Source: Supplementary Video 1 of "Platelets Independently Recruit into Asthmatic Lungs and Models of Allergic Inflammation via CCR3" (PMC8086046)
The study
The authors ask how platelets behave in allergic inflammation. They use human lung sections and male BALB/c mice given house dust mite extract or saline through the nose, then challenged locally. Because lungs move too much for stable filming of platelet-sized objects, they film the exposed cremaster muscle of living mice.

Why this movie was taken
It is the control recording, from a mouse sham-sensitized with intranasal saline (ten doses, days 0 to 11) and challenged with saline under the skin of the scrotum on day 13. On day 14, PE-conjugated anti-mouse CD49b antibody was injected intravenously to tag platelets (bright signal; other cell types may also express CD49b). The text says a low level of bright-field light was also applied, so other blood components and tissue may be faintly visible. Single greyscale panel showing a postcapillary venule, 63x objective. Recorded for 10 s, played back at 8 frames per second; 173 frames, so about 0.06 s per frame if the file covers the whole recording. No scale bar or clock.

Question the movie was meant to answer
How do tagged platelets move within the venule and relative to its wall in this control animal?

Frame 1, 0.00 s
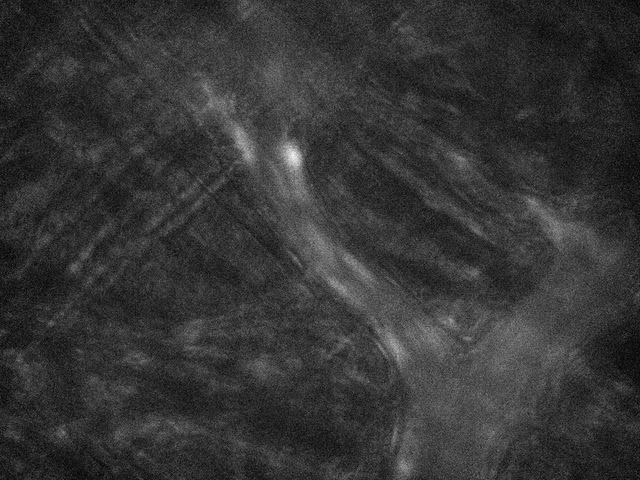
A narrow venule runs between cremaster muscle fibres and opens into a wider one, so blood probably drains from the narrow branch into the wide trunk, although one frame cannot show flow direction. In venules generally, red cells crowd the centre of the stream and push platelets toward the wall. Resting endothelium discourages attachment by releasing nitric oxide and prostacyclin and by keeping most of its P-selectin stored inside the cell. Inflamed endothelium displays P-selectin, which can slow platelets and leukocytes into brief tethering or rolling. This saline-treated mouse provides the baseline: do platelets simply pass through, or do some interact with the wall without allergen?

At this moment the lumen holds a diffuse haze, with elongated streaks along the narrow branch that could be CD49b-tagged platelets smeared by fast flow during the exposure, or signal along the wall. One compact, much brighter body lies near the wall at the upper end of the branch. Its sharp outline suggests something slow or stationary, but that needs later frames. It is broad relative to the branch for a single platelet, so it may be a small cluster, a CD49b-bearing leukocyte, or a platelet enlarged by defocus. No carpet of adherent platelets lines the wall.

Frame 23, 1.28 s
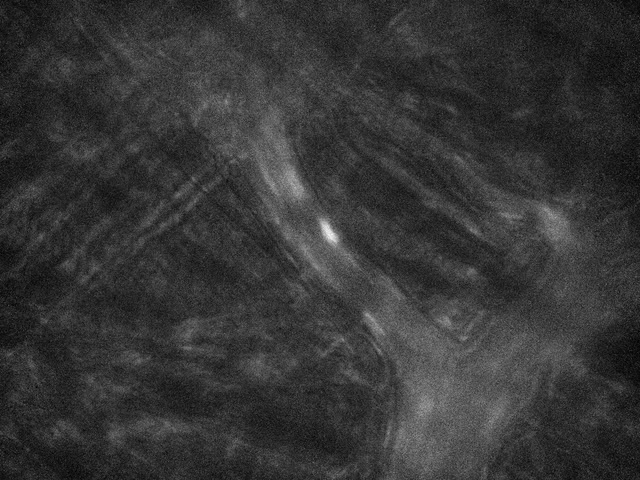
The venule wall probably catches one CD49b-tagged body, presumably a platelet or small cluster, for about a third of a second and then lets it go, while blood carries most tagged bodies past. The compact body first seen at the upper end of the branch separates into a leading and a trailing part by 0.12 s, so its sharp outline did not mean it was attached. The leading part moves toward the trunk, supporting drainage in that direction, and its steps shrink from about 0.8 of a branch width per frame until it stops beside the wall just upstream of the junction at 0.35 s.

It stays there in every frame to 0.64 s while other bodies pass, then slides on by 0.76 s as a large group comes down the same side. Its arrival, halt and departure can all be followed, so two bodies crossing the same point are an unlikely explanation. A slow layer of plasma at the wall should still let it creep; short-lived bonds, or a snag on an uneven wall, fit better. The streaks elsewhere keep rearranging, as passing platelets would. The bright body now in mid-branch is a later arrival that entered near 1.05 s.

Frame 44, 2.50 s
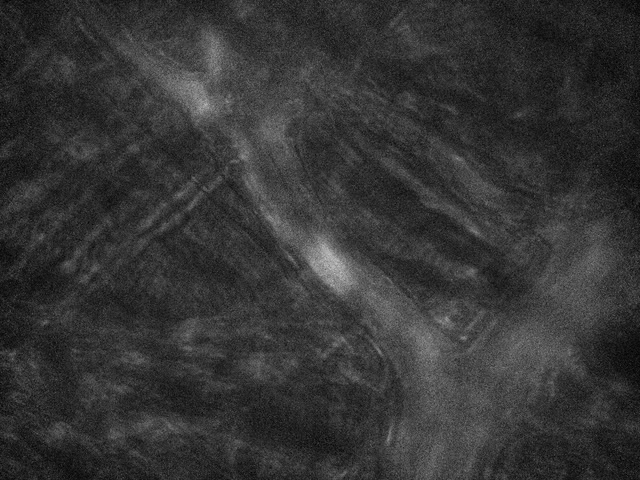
Several upstream channels feed CD49b-tagged bodies into the branch, which carries them toward the trunk without lasting wall attachment. Separate streams bend in from two upstream arms and merge, the converging layout expected of a collecting venule, and signal also comes and goes in a third arm joining the trunk. This strengthens the case for drainage toward the trunk.

The bright mid-branch body, which came in along the wall at about 0.6 of a branch width per frame, nearly stops between 1.34 and 1.40 s. It then creeps at about 0.2 per frame and regains about 0.4 by 1.63 s. Each step can be followed, so this is one body that slowed and sped up again; brief wall contacts could do that, and so could a drift into slower and then faster blood. A smaller body probably follows the same wall between 1.86 and 2.09 s without stopping. The broad, soft-edged body in the branch at 2.50 s is a new arrival: an out-of-focus platelet group or a CD49b-bearing leukocyte. The quiet wall fits unactivated endothelium, although adhesion molecules are not labelled here.

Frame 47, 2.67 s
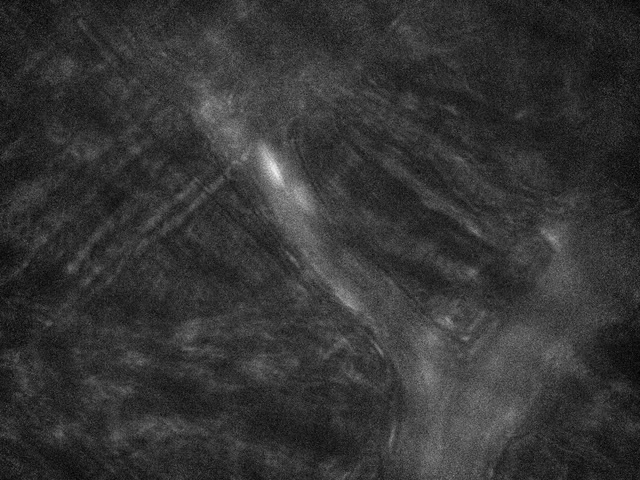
The blood carries CD49b-tagged bodies, presumably mostly platelets, to the trunk without stopping, and frame-by-frame tracking now shows this directly. The broad body in mid-branch at 2.50 s advances by about a full branch width per frame and reaches the junction by 2.62 s. It is then lost in the trunk's diffuse signal, confirming drainage in that direction.

A smaller body hugging the wall behind it covers roughly two-thirds of that distance per frame or a little less. That lag fits viscous drag near the wall; its steady progress argues against tethering. Upstream, signal from converging arms feeds into the branch, where a bright spindle and a fainter body travel in line at 2.67 s; which arm supplied each is unclear.

At these speeds the branch empties within a few tenths of a second, so the body that almost halted at 1.34–1.40 s was moving very differently from its surroundings. A spot at the third arm's mouth barely moves between 2.62 and 2.67 s, too brief to call adhesion.

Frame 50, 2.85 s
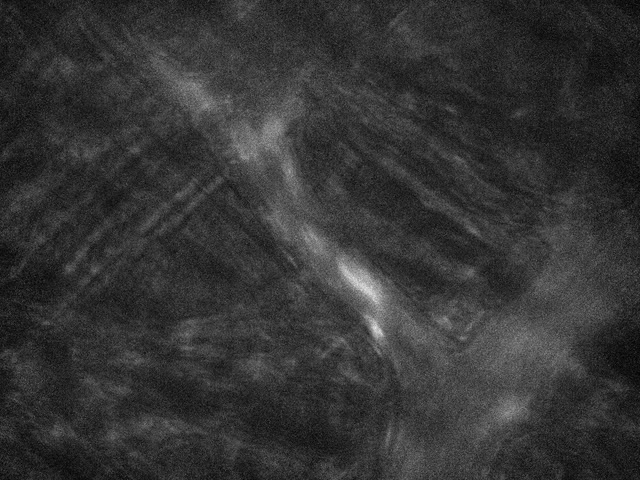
A small CD49b-tagged body on the branch wall now slows sharply just upstream of the junction, a possible brief platelet-wall interaction in this control mouse. Its step falls from about 0.55 of a branch width per frame at 2.67 s to about 0.2 by 2.85 s, and its signal tightens from a streak to a compact spot, as expected when a body moves less during the exposure. It still creeps forward, so it is not firmly attached. Meanwhile the brighter spindle, probably the same one throughout, sweeps down mid-branch at several times that pace and nearly draws level by 2.85 s.

Short-lived bonds, perhaps platelet GPIb with endothelial von Willebrand factor or P-selectin, could cause this drag; slow flow where the branch widens could too. My earlier remark that this body's steady progress argued against tethering no longer holds. The spot at the third arm's mouth was gone by 2.73 s, which argues against lasting adhesion there, while both upstream arms keep delivering tagged bodies.

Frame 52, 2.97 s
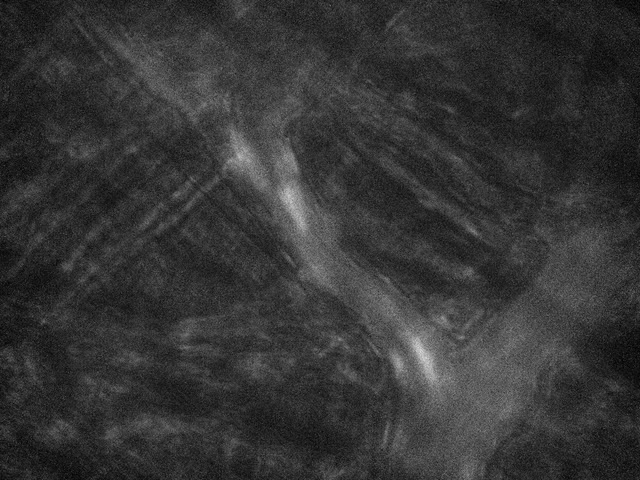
The small CD49b-tagged body near the branch wall picks up speed again, so its slowing was temporary. Its steps grow from about 0.2 of a branch width just before 2.85 s to about 0.4 and then 0.55 in the two that follow, while the brighter spindle takes longer ones and its leading end passes it. The spindle's own second step is shorter as it enters the junction, even though it travels away from that wall, so blood does slow where the channel widens. Widening alone therefore explains poorly why the small body speeds up at the same place. A fast-breaking bond that held it back and then failed is possible; a drift from a slower to a faster layer would look similar, and it never fully stopped. It also dims, probably by leaving focus.

In the trunk, a tagged body sweeps along the wall opposite the branch mouth and away from the third arm, showing where the merged flow leaves. Both upstream arms deliver fresh streaks, which have not yet merged at 2.97 s. Blood therefore continues to carry tagged bodies through this control venule, with no lasting attachment seen.

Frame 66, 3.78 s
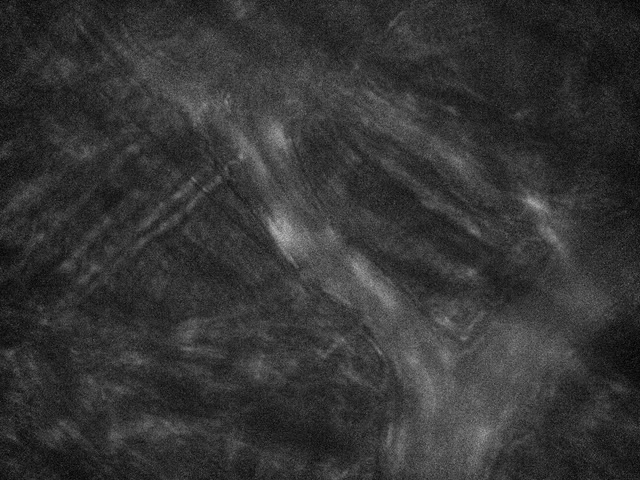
Blood keeps delivering CD49b-tagged bodies in bursts, and those near the walls travel at unequal speeds, though none visibly sticks in the branch. The paired streaks seen in the upstream arms at 2.97 s have given way to broad signal in mid-branch by 3.08 s. A small body then follows the wall on the trunk-junction side, covering about three-quarters of a branch width in each of two steps from 3.26 to 3.49 s, which suggests steady transport. Along the opposite wall, a bright body creeps at only about a quarter of a branch width per frame from 3.14 to 3.31 s, then quickens to about 0.35 by 3.49 s and fades. Faster bodies pass on its inner side, so it is probably in the slow layer against the wall, with transient bonds as another possibility. A later compact body on that wall advances a little over a branch width from 3.66 to 3.78 s.

At the upstream end of the third arm, a spot stays in place from 3.49 to 3.66 s, then brightens and sits slightly nearer the trunk by 3.78 s. It may be a lingering body, or successive arrivals through a narrow feeder, so later frames must show whether it holds.

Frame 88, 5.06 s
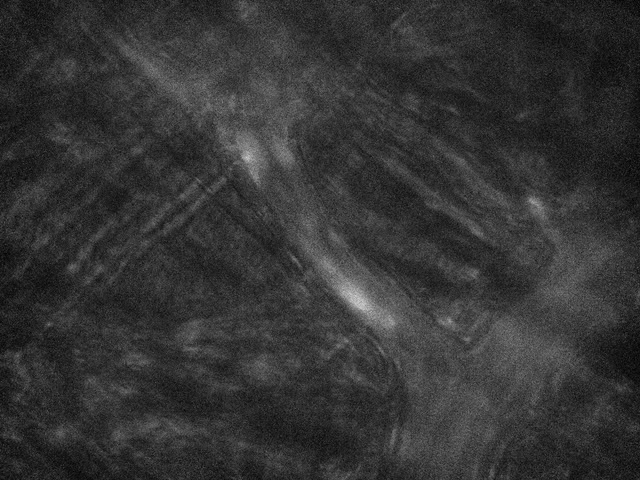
Several CD49b-tagged bodies pause in this control venule while a bright one, probably one or more platelets, glides past along the wall and round the bend into the trunk. The gliding body covers about 0.55 of a branch width per frame from 3.84 to 4.19 s without slowing, so flow along that wall is steady. A fainter body on the same wall just upstream of the junction nearly stops at 4.30–4.36 s, and a small one near the branch entrance stays in place from 4.42 to 4.53 s before moving off.

The clearest pause begins at 4.71 s. A streak running down the branch slows within two frames to a compact spot just upstream of the junction and holds its place to 5.06 s. It appears away from either side wall, so it may be on the wall facing toward or away from the viewer; brief bonds are the likeliest cause.

At the third arm's upstream end, streaks pass until 4.01 s, then a faint body stays fixed from 4.07 s. Signal there more than doubles at 4.36 s and falls by about half at 4.94 s, as if a second body had joined and left. Both upstream arms supply fresh signal at 5.06 s.

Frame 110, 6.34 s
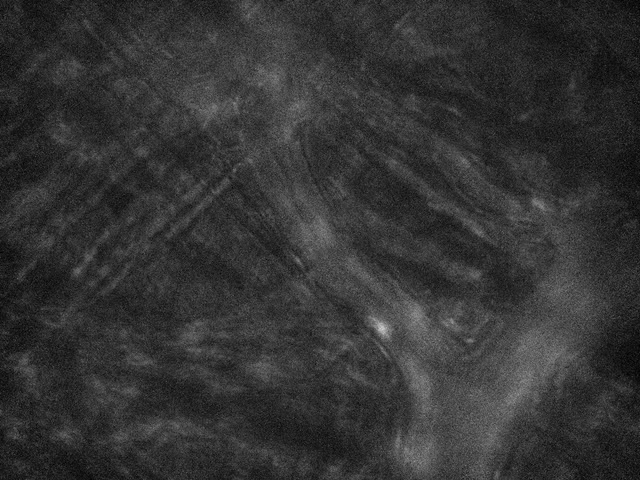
A CD49b-tagged body, presumably one or a few platelets, has stopped on the branch wall just upstream of the junction while a burst of others passes and then thins out. Weak signal marks this spot from 5.64 s, and a compact body shows there from 6.05 s, staying in place in each frame to 6.34 s. Streaks on the same wall run up to and past it, around 5.99 and 6.16 s, so blood there is not stagnant and the body is probably tethered. Whether the earlier weak signal is the same body is uncertain.

The body that paused just upstream of the junction at 4.71 s left between 5.17 and 5.29 s, as a large bright group swept over it. The upstream arm that supplied strong streaks until 5.70 s is faint by 5.93 s, and mid-branch holds mostly diffuse signal at 6.34 s. Two bodies in line along the opposite wall at 6.10 s reach the junction corner by about 6.34 s, where a soft patch of signal remains.

The spot at the third arm's upstream end stays at one point throughout, at nearly steady brightness, so one retained body now fits better than repeated arrivals.

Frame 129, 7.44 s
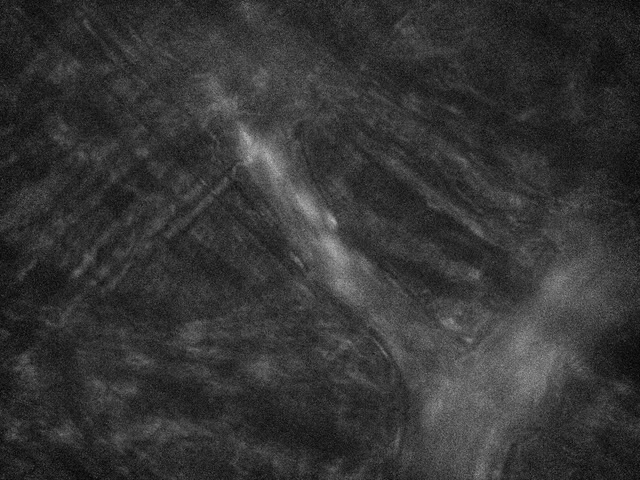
The CD49b-tagged body on the branch wall just upstream of the junction, presumably one or a few platelets, stays tethered until 6.69 s and then visibly lets go. It keeps the same place and nearly the same brightness in every frame from 6.34 s, slips downstream at 6.74 s, smears toward the trunk by 6.86 s and is gone by 6.92 s. Its spot had been occupied for about 1.1 s, and for at least 0.6 s by this compact body, while inner bodies cross the branch in a few tenths of a second. Near-wall drag alone should still let a body creep, so short-lived bonds are likely, perhaps GPIb with von Willebrand factor. Release without build-up fits a resting wall. A softer patch at the opposite corner of the junction persists until about 7.2 s, too diffuse to tell a held body from slow flow.

The spot at the third arm's upstream end keeps its place, dimming, until 7.27 s and is gone by 7.44 s. That is more than 3 s of occupancy, the longest retention so far, yet still reversible.

A large new burst gathers where the upstream arms meet at 7.09 s, then stretches along the branch by 7.44 s. Its breadth suggests many platelets travelling together, or a defocused group, rather than adhesion.

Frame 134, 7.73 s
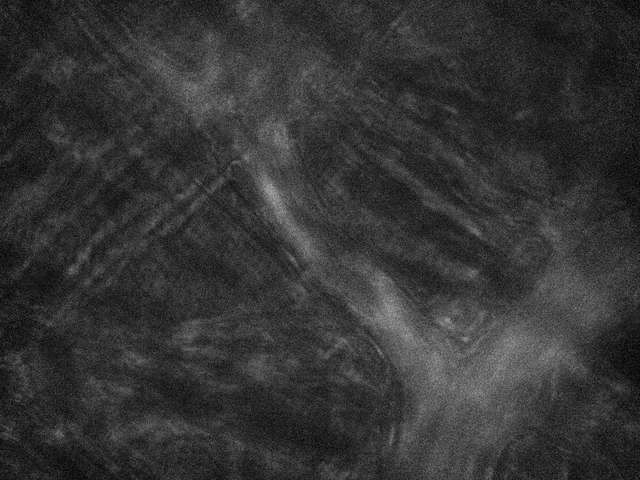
The burst of CD49b-tagged bodies, presumably mostly platelets, is swept through the branch as a loose train rather than settling on its wall. Its leading part blends into the junction's diffuse signal by about 7.6 s. The bright trailing group advances by roughly 0.65 to 0.95 of a branch width per frame and nears the junction by 7.73 s. That continuous advance rules out firm adhesion for the group, although individual platelets within it cannot be resolved. A small spot on the trunk-junction-side wall moves only about a quarter of a branch width from 7.44 to 7.50 s and is then lost, too brief to separate near-wall drag from a tether.

Meanwhile, one upstream arm feeds a slender new streak that advances along the opposite wall from 7.62 to 7.73 s, while a broader body appears at the other arm's outlet. In small venules, viscous flow mixes joining streams little, which probably keeps each arm's cells on their own side. Gliding close to the wall may therefore reflect where blood entered, not attraction to endothelium.

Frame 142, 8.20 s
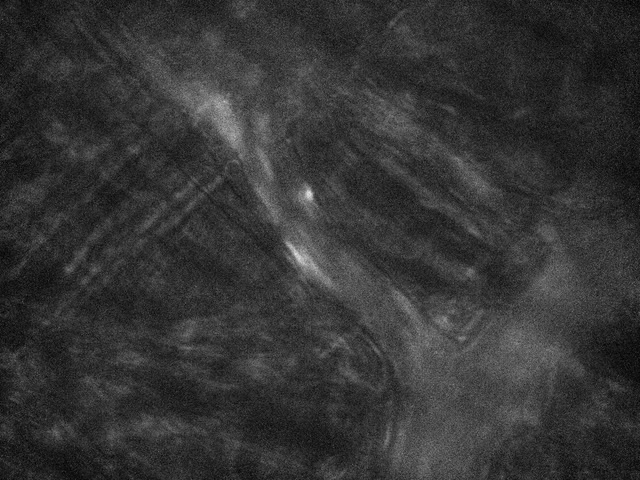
A CD49b-tagged body, presumably a platelet or small cluster, brakes almost to a standstill on the branch wall nearer the third arm, another probable brief catch in this control venule and one whose whole approach can be followed. It enters along that wall from the adjacent upstream arm and advances about 0.4 of a branch width per frame from 7.91 to 8.02 s. Its steps then shrink to about 0.3 and 0.1, and it barely moves by 8.20 s, as its streak shrinks to a bright, compact spot.

Slow near-wall flow explains this poorly, because a streak just ahead of it passed the same stretch at about half a branch width per frame. A bright body on the opposite wall also moves on, by over half a branch width from 8.14 to 8.20 s. Quickly forming bonds, perhaps GPIb with von Willebrand factor or P-selectin, are therefore probable. A pause of about one frame cannot show firm adhesion, and an unusually slow layer against the wall remains possible; later frames must show whether it releases.

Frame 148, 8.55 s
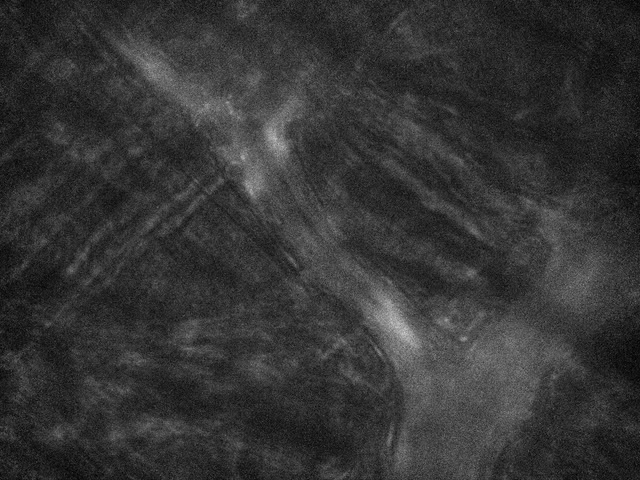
The CD49b-tagged body caught on the branch wall, presumably a platelet or small cluster, stays held and then lets go, another complete catch and release in this control venule. From 8.14 to 8.37 s it moves less than its own width, while a large bright group sweeps past at roughly 0.75 to a full branch width per frame. It shifts slightly downstream by 8.43 s, stretches into a faint streak by 8.49 s and speeds up to nearly half a branch width per frame by 8.55 s, still close to the same wall.

A slow layer at the wall explains a near-stop followed by acceleration along the same lane poorly. A few weak bonds, perhaps GPIb with von Willebrand factor or P-selectin, probably failed under drag. Release follows just after the group draws alongside, so local disturbance may have helped, but one coincidence cannot show cause.

The group reaches the junction by 8.55 s without settling, and both upstream arms deliver new bodies. Contact here is brief and does not visibly recruit others.

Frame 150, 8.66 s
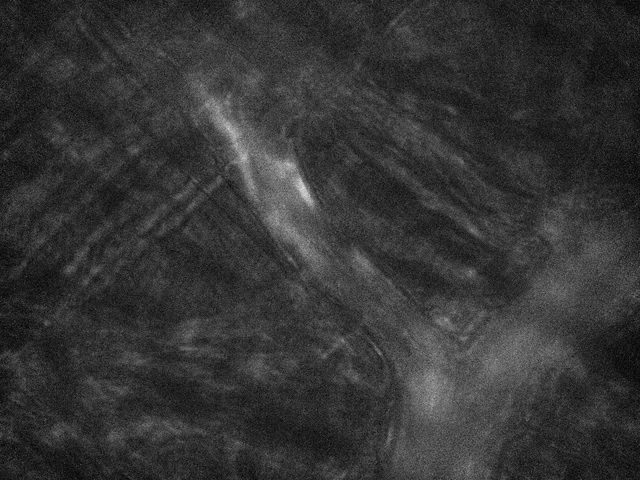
The two upstream arms send CD49b-tagged bodies, presumably mostly platelets, into the branch side by side, and each stays next to the wall it entered along. This supports my earlier suggestion that position near the wall partly reflects the feeding arm, because low-inertia laminar flow mixes joining streams little. A bright body from the arm on the third-arm side hugs that wall yet advances roughly 0.5 to 0.65 of a branch width in each step. It has not paused like the body released just before, so being near the endothelium is not enough for capture. On the opposite wall, one body stretches into a long, faint streak in faster flow, while broad signal behind it narrows to a thin strand as it enters the branch.

The large group keeps moving about 0.6 of a branch width per frame, turning into the trunk and fading, probably through dispersal or loss of focus. The released body continues as a faint streak down the third-arm-side wall at about half a branch width per frame. Blood in that lane therefore moves fast enough to carry it, which strengthens the case that it had been held. Nothing visibly arrests over these 0.11 s.

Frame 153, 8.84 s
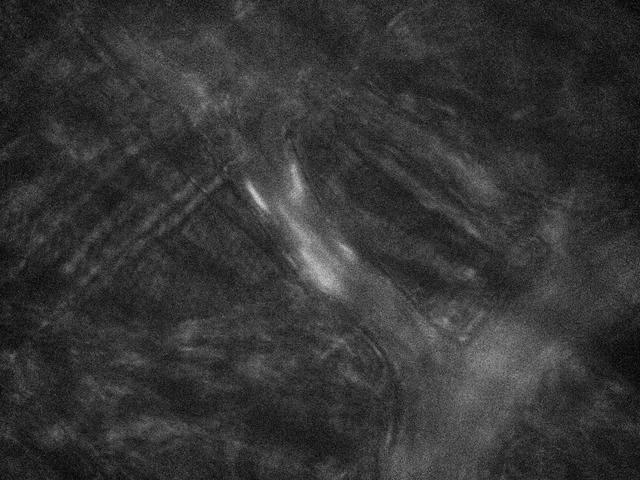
Laminar shear sorts the incoming CD49b-tagged bodies, presumably mostly platelets, into slower wall lanes and a faster inner stream. The bright body on the third-arm-side wall advances about 0.4 to 0.5 of a branch width per frame, then becomes fainter without stopping. The broad mid-branch group moves slightly faster and draws level with it by 8.84 s. On the opposite side, a broad arrival at 8.72 s appears to separate into a slender wall-hugging streak and a portion that moves ahead toward the group, as a velocity gradient would produce, although separate bodies could look the same.

Curved signal at the outlet of the third-arm-side feeder straightens but advances only about 0.1 to 0.15 of a branch width per frame from 8.72 to 8.84 s. Slow flow at the inner corner where streams merge probably explains this; a weak tether or successive arrivals remain possible. Its creep argues against firm adhesion, and blood keeps sweeping other bodies past.

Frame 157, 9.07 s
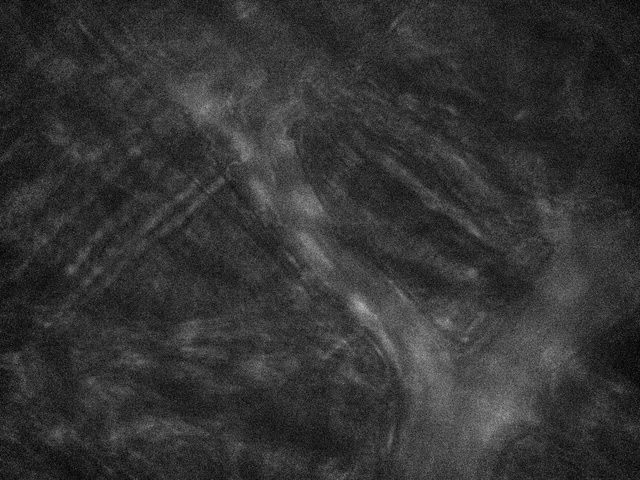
The third-arm-side wall delays another CD49b-tagged body, presumably a platelet or small cluster, just inside the branch, though it never fully stops. After a short advance to 8.90 s, the body rounds up and creeps about a tenth of a branch width per frame, drifting slightly inward and dimming by 9.07 s. Another body on that side had just passed at several times this pace. A weak tether is therefore possible, but a sheltered slow layer at the inner corner fits continuous creep at least as well, and release is not yet visible.

Blood elsewhere keeps moving. The slender body on the opposite wall advances about 0.5 to 0.8 of a branch width per frame, while a spot ahead of it near the bend creeps from 8.95 to 9.01 s. The mid-branch group enters the trunk and fades.

Signal also travels between the muscle fibres into the third arm's upstream end from 8.84 to 8.95 s. This supports a narrow feeder there and shows that blood can carry a body through it within a few frames. The spot fixed there until 7.27 s was therefore more probably retained than simply moving slowly.

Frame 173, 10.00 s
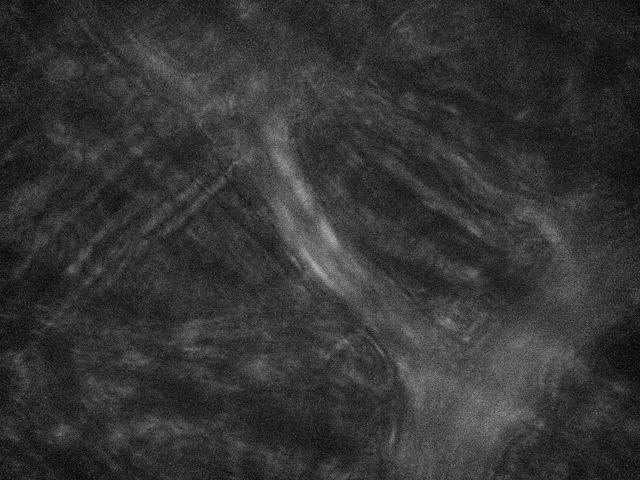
Blood clears the wall-side bodies and refills the same lanes with new CD49b-tagged ones, presumably mostly platelets, so the recording ends without lasting attachment or build-up. The body slowed on the third-arm-side wall at 9.07 s speeds up as soft signal drifting into faster inner blood from 9.13 s, so whatever delayed it did not hold. A slender streak near the same place at 9.24 s is a later arrival that entered along that wall and moves on without pausing.

Along the opposite wall, one body travels from the branch entrance at 9.53 s to mid-branch at 9.71 s, and another repeats the course from 9.83 to 10.00 s. They advance roughly 0.4 to 0.9 of a branch width per frame, as expected of near-wall transport without capture. The second nearly reaches the spot the first occupied, so sparsely sampled frames can make successive bodies look like one that lingers. The body held to 6.69 s differs, because it kept its place in every consecutive frame.

Over these 10 s, the saline-treated venule shows mainly passage, with several brief catches and releases, clearest at 0.35–0.64, 6.05–6.69 and 8.14–8.37 s, and one longer retention at the feeder. That fits largely quiescent endothelium, though its activation state was not measured.

